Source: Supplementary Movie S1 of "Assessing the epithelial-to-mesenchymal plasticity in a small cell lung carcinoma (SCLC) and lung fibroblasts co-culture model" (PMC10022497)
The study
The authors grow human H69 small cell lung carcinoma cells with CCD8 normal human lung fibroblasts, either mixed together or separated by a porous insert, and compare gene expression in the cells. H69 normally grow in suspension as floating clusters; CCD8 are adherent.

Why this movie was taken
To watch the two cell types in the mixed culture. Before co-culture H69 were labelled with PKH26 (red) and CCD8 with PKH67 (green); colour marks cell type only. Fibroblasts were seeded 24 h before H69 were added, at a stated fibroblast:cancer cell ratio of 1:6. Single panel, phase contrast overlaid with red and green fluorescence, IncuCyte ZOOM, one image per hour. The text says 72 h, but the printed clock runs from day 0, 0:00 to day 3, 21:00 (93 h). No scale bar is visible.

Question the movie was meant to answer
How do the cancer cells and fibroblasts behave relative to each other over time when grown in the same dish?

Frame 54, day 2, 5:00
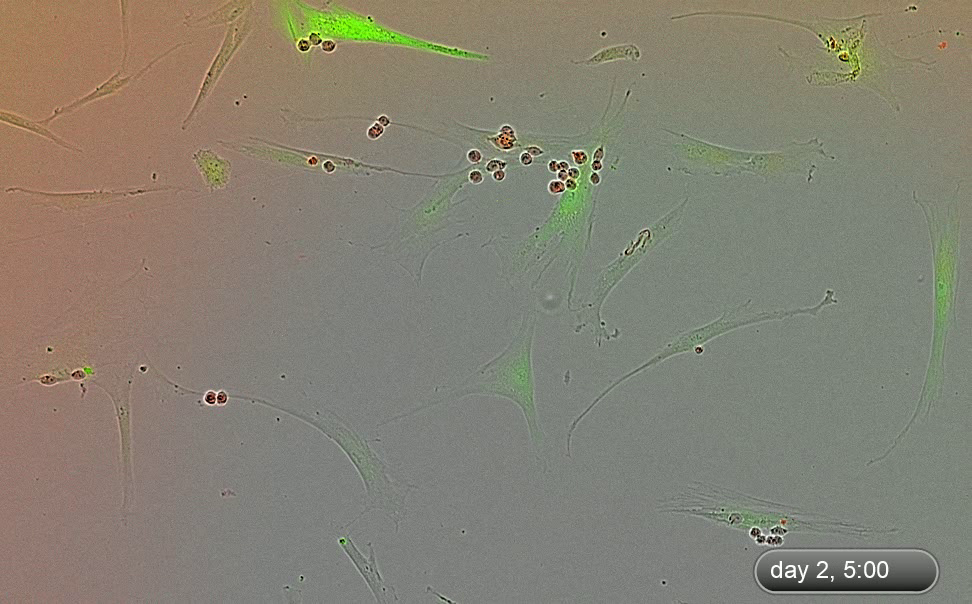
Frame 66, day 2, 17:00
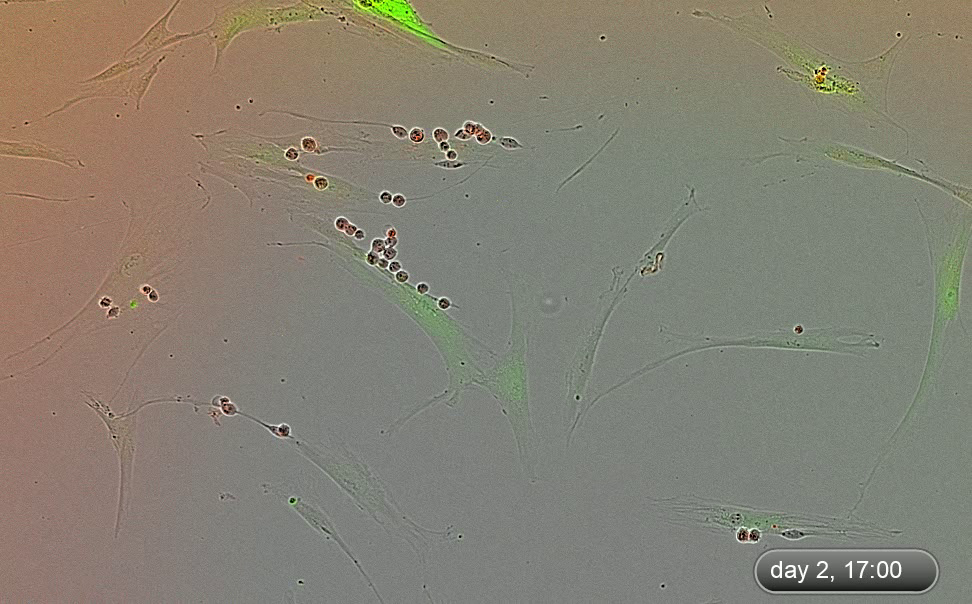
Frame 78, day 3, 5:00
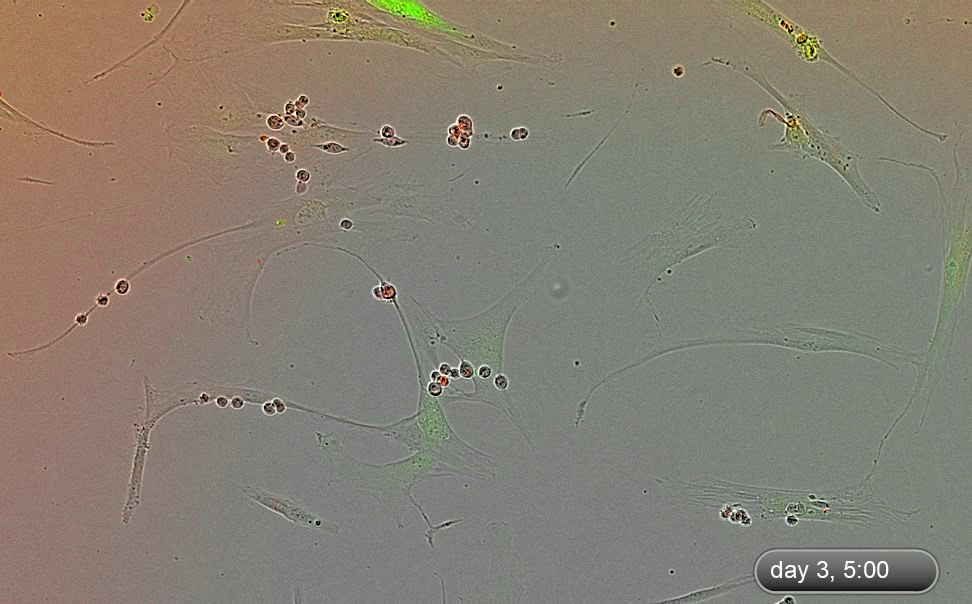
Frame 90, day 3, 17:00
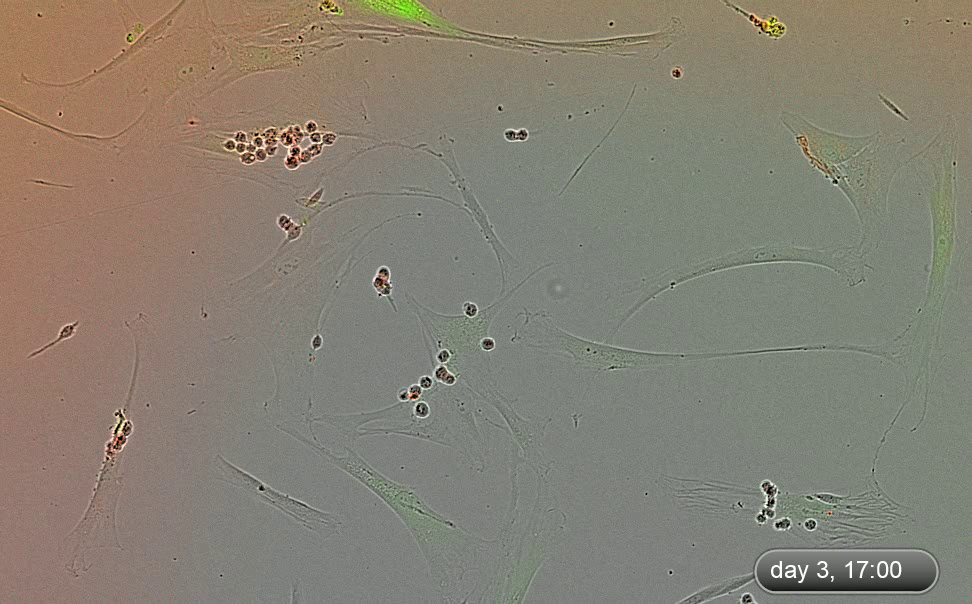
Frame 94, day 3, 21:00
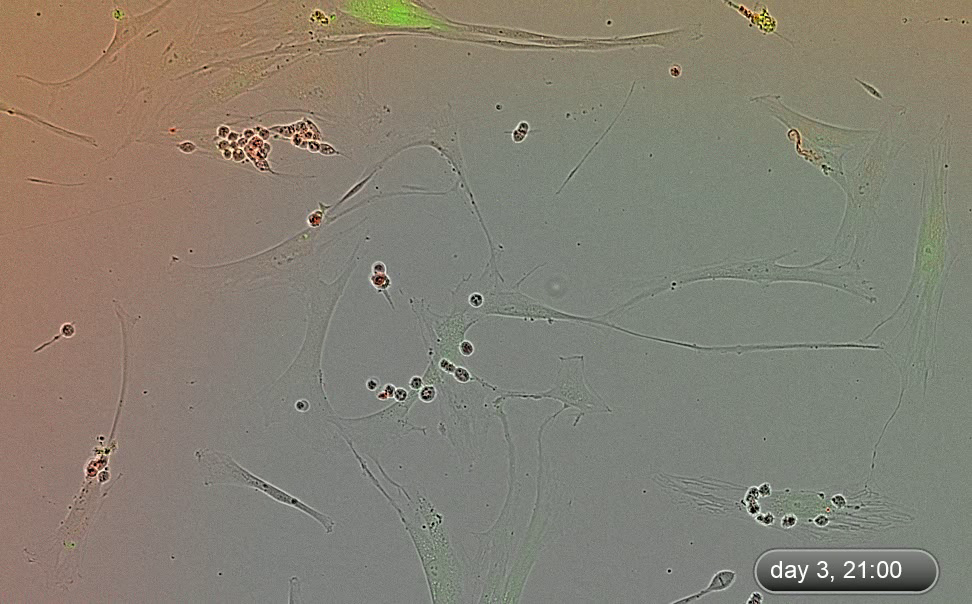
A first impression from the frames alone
Several H69 cells become spindle-shaped and aligned with thin fibroblast strands, some for hours, then many round up. Seen: normally round H69 cells become pointed at both ends and aligned with thin processes, with several at once around day 2, 10:00-18:00. Another spindle persists from about day 2, 23:00 to day 3, 5:00. Cells within the gathered mass are round again. H69 is known as a suspension line, so this may be passive stretching, curvature-guided adhesion to a fibre, or brief active spreading. It bears on the study's plasticity question, but shape alone does not show EMT.

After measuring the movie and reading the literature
Round lung cancer cells briefly stretch along fibroblasts
In five tracked cases, small cell lung cancer cells that are normally round became pointed spindles along fibroblasts for hours, and four of the five were seen to round up again; the source paper already describes this temporary stretching, and its cause cannot be settled from the movie.

The cause could not be tested decisively, and the paper already reports the event. The one mechanical test available came out undecided.

H69 small cell lung cancer cells normally float as round cells. In this co-culture they stick to fibroblasts, and some become pointed spindles. I followed five such cells hour by hour after correcting for stage jitter. They were chosen because they were elongated, so they say nothing about frequency. Four of the five (A, C, R, D) were seen to become round again, after about 5-9 h; the fifth, B, was lost in a crowd. D lies before the stated window. Cell C is clearest: 31 x 7 um at its longest, round by frame 80. A and C are single bodies with two tapered tips. The long axis lay within 20 degrees of the local strand in 24 of 29 cell-frames; five did not, one by 48 degrees. The one single H69 cell off the fibroblasts stayed round in 27 of 27 frames. In the second movie a spindle on a fibroblast body lasts from frame 40 to 53 and then rounds, and others lie on fibroblast edges; the thin-strand form is only weak there.

Why they elongate is open. If fibroblast pulling alone did it, a cell should lengthen as its neighbours on the strand move apart. Cell A does so at frames 57-58 but is longest at frame 61, when they have moved closer. Cell D does so at frames 41-44 but then shortens as the distance grows. Neither correlation differs from zero (n=6 and n=7 frames), and the marker cells can slide. Outlined area was larger in the elongated state in four of four cells, with few round frames; flattening may be active or imposed. I therefore give active spreading about 40% as a contributor and pure pulling about 35%. The first reader was right to leave these options open and to say shape does not show EMT.

The source text says some cells are "temporarily stretched as the fibroblasts migrate". Figure 1A is this movie, with insets of pointed cells, and Figure 1B draws one. Figures 2, 6 and 7 and the supplements show no other cell images. Miyazaki 2019 shows other cancer lines elongating along fibroblasts through integrin a5b1 and fibronectin, and stable spindle-shaped adherent H69 sublines are known.

What is left as new is small: durations and aspect ratios for five selected cells.

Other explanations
1) Only passive stretching by moving fibroblasts, the authors' reading: for, A in frames 57-58 and D in 41-44; against, A in 59-61, D in 45-46 and rounder neighbours nearby; none decisive; about 0.35. 2) Passive draping of a soft cell over a thin fibre: fits alignment; not separable at one frame per hour; about 0.15. 3) Stable EMT change or an adherent H69 variant: against, 4 of 5 rounded within hours; no marker was imaged; about 0.03. 4) Overlapped pairs, fibroblast fragments or jitter: excluded for A and C by close-ups; less firmly for B, R and D. The rest, about 0.4, is a contribution from active spreading.

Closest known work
PMC10022497 (opened): same movie and same phenomenon, named temporary stretching. PMC6342997, Miyazaki 2019 (opened): Panc-1, A549 and other lines elongate along fibroblasts by integrin a5b1-fibronectin, and MKN-45 and STKM-1, which hardly spread on plastic, spread on fibroblasts. Same: fibroblast-dependent elongation. Differs: no small cell line found by keyword search, and no repeated rounding in the passages read. PMC4069054 (opened): adherent, spindle-shaped, mesenchymal H69 sublines; differs in being a selected stable state. Left as new: only the hour-scale durations and the aspect ratios of five selected cells.

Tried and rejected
Flank-distance test for active spreading: my first version used a marker cell lying lower than the strand for cell A and made the distance look flat, then falling; redone with the H69 mass on the same strand it first rises, so the argument for active spreading is withdrawn as a main claim. Automatic aspect-ratio counting rejected: 307 filtered detections include many fibroblasts, debris and doublets. First free-doublet crop missed most of it (redone). First jitter script failed (redone). Marker centres for the flank test were read by eye. Searches gave no other report of hours-long H69 switching on fibroblasts; they cover only open PMC titles and abstracts. Laser cutting, myosin inhibition and adhesion staining cannot be run on a movie.

